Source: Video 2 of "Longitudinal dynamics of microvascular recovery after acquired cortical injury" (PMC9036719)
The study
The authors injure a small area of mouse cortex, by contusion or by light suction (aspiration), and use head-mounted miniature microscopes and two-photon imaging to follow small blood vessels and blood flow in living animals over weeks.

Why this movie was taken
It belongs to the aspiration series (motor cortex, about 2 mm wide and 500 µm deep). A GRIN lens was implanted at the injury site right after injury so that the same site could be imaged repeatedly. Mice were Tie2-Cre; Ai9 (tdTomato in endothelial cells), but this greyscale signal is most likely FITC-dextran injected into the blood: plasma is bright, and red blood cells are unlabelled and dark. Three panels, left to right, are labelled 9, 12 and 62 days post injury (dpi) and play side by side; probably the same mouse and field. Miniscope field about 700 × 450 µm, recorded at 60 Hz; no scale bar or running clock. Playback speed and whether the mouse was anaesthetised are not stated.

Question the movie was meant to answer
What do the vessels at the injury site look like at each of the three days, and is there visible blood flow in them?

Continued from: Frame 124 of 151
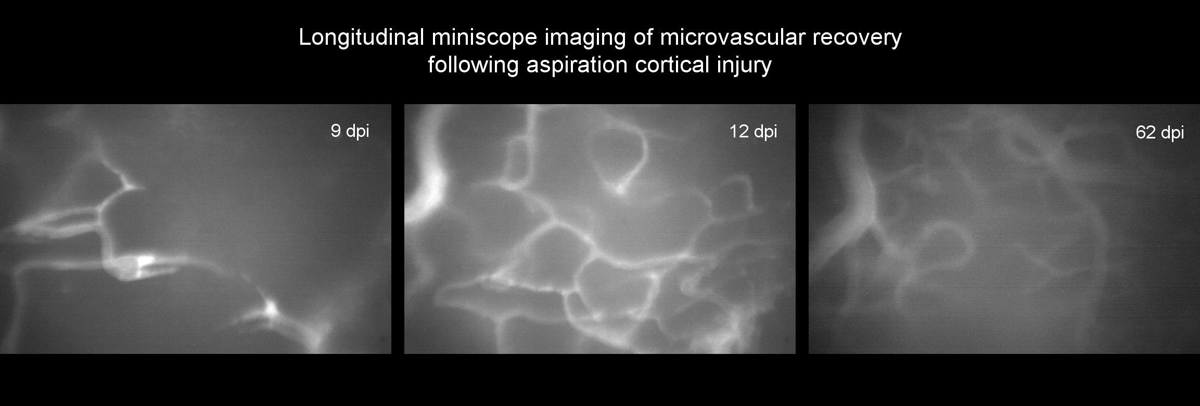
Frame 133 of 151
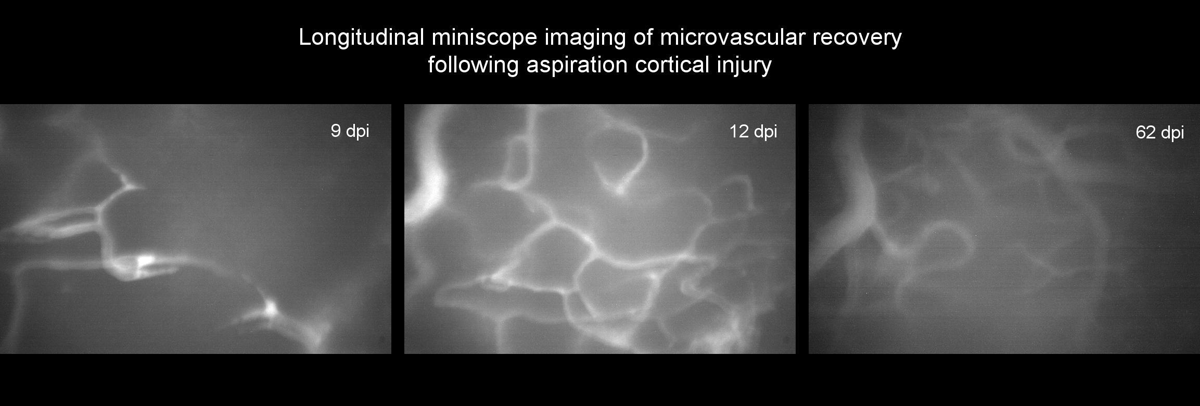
At 12 days, the group of red cells in the polygonal loop's lower side stands still just short of the three-way junction for several frames, then starts back toward the fork, slowly at first. The beads behind it drift the same way, so forward flow is returning to a segment that had stalled and reversed. The fork is no longer darker than usual, which fits cell crowding there having eased. At the round loop's lower junction only a small plasma spot appears, and no bright stretch can be followed along the crosswise branch.

A small side pocket on the vessel that connects to the polygonal loop's apex keeps the same signal throughout. Plasma stays in it, so it may be a short sprout with little exchange, or a branch turning into depth.

At 9 days, plasma passes from the swelling up the limb and brightens the near arm of the hairpin strongly, while a run of red cells moves down the thin branch from the pointed tip to the same bend. Two streams therefore join there. The 62-day trunk and loop stay filled, with no distinct pocket to follow.

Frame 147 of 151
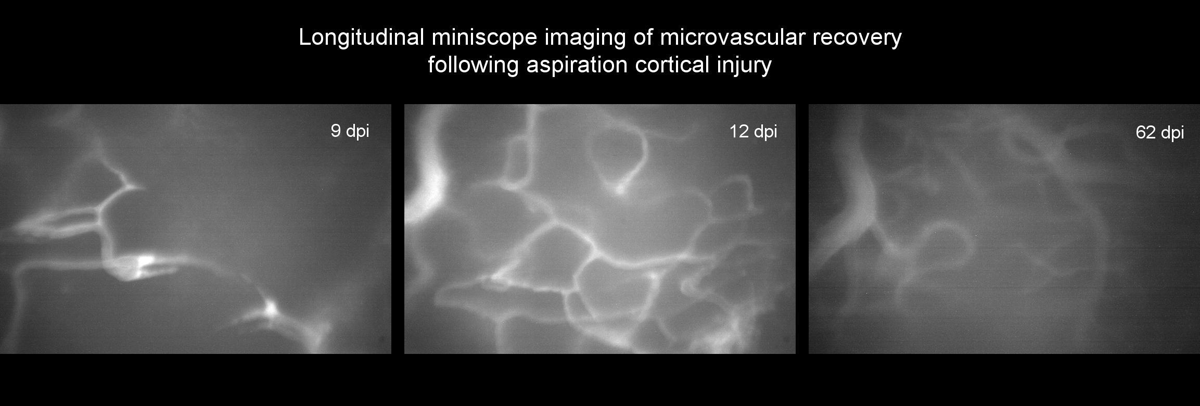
At 12 days, forward flow is re-established in the polygonal loop's lower side: the stranded group of red cells slides back to the fork, picking up speed, and trains of beads again run from the three-way junction. The stall and reversal were therefore temporary, without any visible change of the vessel. Two plasma pockets run along the crosswise branch from its near arm, through the round loop's lower junction and past the opposite limb, and the first reaches the curved vessel beyond. Another enters at the shared upper corner and crosses the apex.

At 9 days, a plasma pocket moves along the tip-side arm of the hairpin to the bend, while plasma from the swelling passes up its limb to meet it. The swelling first darkens and then averages slightly brighter, but it fluctuates from frame to frame, as expected if plasma-rich and cell-rich blood alternate through it; the patch at its end persists.

At 62 days a faint plasma pocket moves from the loop's root into the connection. No vessel grows or regresses, so the differences between days reflect slower remodelling or a changed focal plane.

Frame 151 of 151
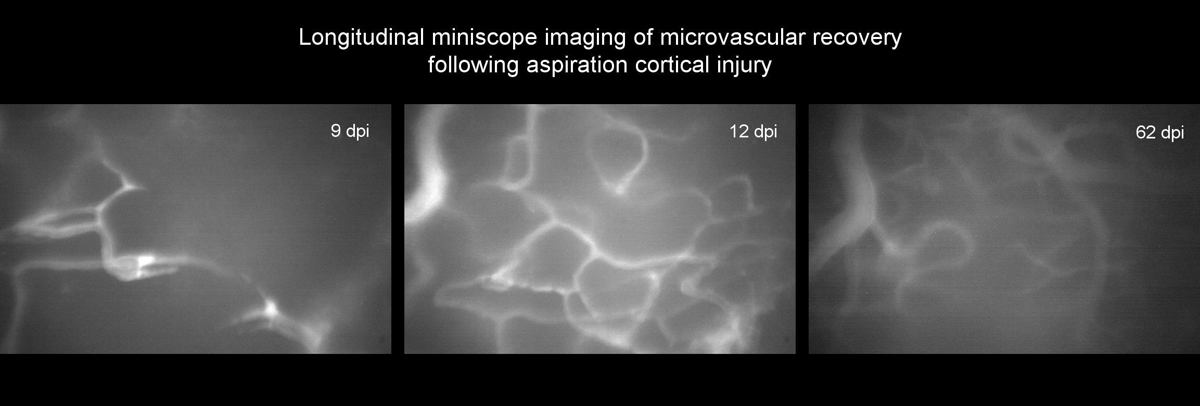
Blood keeps moving over these last frames while every vessel keeps its course. At 12 days, red cells again run along the polygonal loop's lower side from the three-way junction to the fork, at roughly 15 µm per frame, while the crosswise branch shows no distinct pocket. The small side pocket near the apex stays evenly filled. At 9 days a plasma stretch travels along the feeding vessel, crosses the swelling and starts up the limb beyond. The 62-day trunk and loop stay filled, and the connection brightens slightly.

Across the movie, all three days show flow with a direction. At 9 days blood crosses the swelling and leaves by one arm of a hairpin, while the other arm and the thin tip branch bring blood to the same bend. At 12 days the loops have two inflows, the long vessel at the shared upper corner and the near arm of the crosswise branch, and one segment between them stalled, reversed and recovered. At 62 days the loop repeatedly drains into the trunk. Sprouting and pruning between days can only be inferred, since no vessel grew or regressed here.

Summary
Cortical microvessels are endothelial tubes whose blood supplies neurons. After aspiration, surviving vessels probably sprout, join and are remodelled by flow, but this movie shows only three short snapshots, so those steps are inferred. Plasma probably carries the dye, and unlabelled red cells displace it.

At 9 days, a few irregular vessels with swellings border areas with no resolved vessels. Plasma stretches repeatedly enter the large swelling from a long vessel, climb a short limb and leave along one arm of a hairpin (frames 7–13, 21–26, 36–42, 64–70); the other arm carries blood the opposite way, to the bend (103–107). At 12 days, a connected mesh of loops is fed from a long vessel at the loops' shared upper corner (21–24) and, separately, along the near arm of a crosswise branch (39–43, 50–53, 70–73, 118–124). The polygonal loop's lower side slowed (about 89–99), stalled, reversed (about 114–122) and resumed (by about 136–145). At 62 days, a broad trunk, small loop and fine branches remain, and plasma pockets followed by cell-rich blood drain from the loop into the trunk (27–32, 57–60, 95–99, 121–124). No vessel grew or regressed.

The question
The movie answers both parts. Vessel form is clear: sparse, irregular vessels with swellings at 9 days, a looping mesh at 12, and a trunk with finer branches at 62 (frame 1 onward). More perfused vessels by 12 days fits angiogenesis, but focal depth or field could differ between days.

Blood flow is visible on all three days, and its direction can be read in several vessels because the same plasma pocket lights successive segments in order. Not every vessel is proven perfused: the thin link from the 9-day swelling to the distal vessels and many faint 62-day vessels show no clear movement. In the 12-day lower side, red cells first advance about 20 µm per movie frame. If each frame is one 60 Hz camera frame, that is about 1.2 mm/s, within reported median speeds for individual cortical capillaries (PMC6750893), but the playback rate is not stated.

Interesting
1. One 12-day segment stalled and ran backward for about 60 µm while its neighbours kept flowing, and the fork at its end was darkest with red cells during the reversal. Two streams meet at that fork, so crowding there may have tipped the pressure difference. I am confident of the reversal, less so of the cause. Stalls lasting a few seconds can lower capillary oxygen in healthy cortex (PMC12340613); this one was probably briefer. Longer recordings with labelled red cells and leukocytes, plus an oxygen probe, would test whether new segments do this often and whether they are later pruned.

2. At 62 days each clear plasma pocket was followed by a dark run through the loop. A slow leukocyte with plasma ahead and red cells piled behind would look like this, but uneven red cell division upstream would too. Labelled leukocytes would separate them. Drainage into the trunk suggests a venule; labelling smooth muscle would check it.

3. At 9 days, the swelling has throughflow yet keeps an unchanging bright patch, perhaps a poorly washed side pocket, a vessel turning into depth, or simply near-saturated signal. A small side pocket near the 12-day loop's apex is equally constant and could be a short sprout. Endothelial tdTomato stacks over successive days would show whether it has a closed tip, extends, connects or regresses.

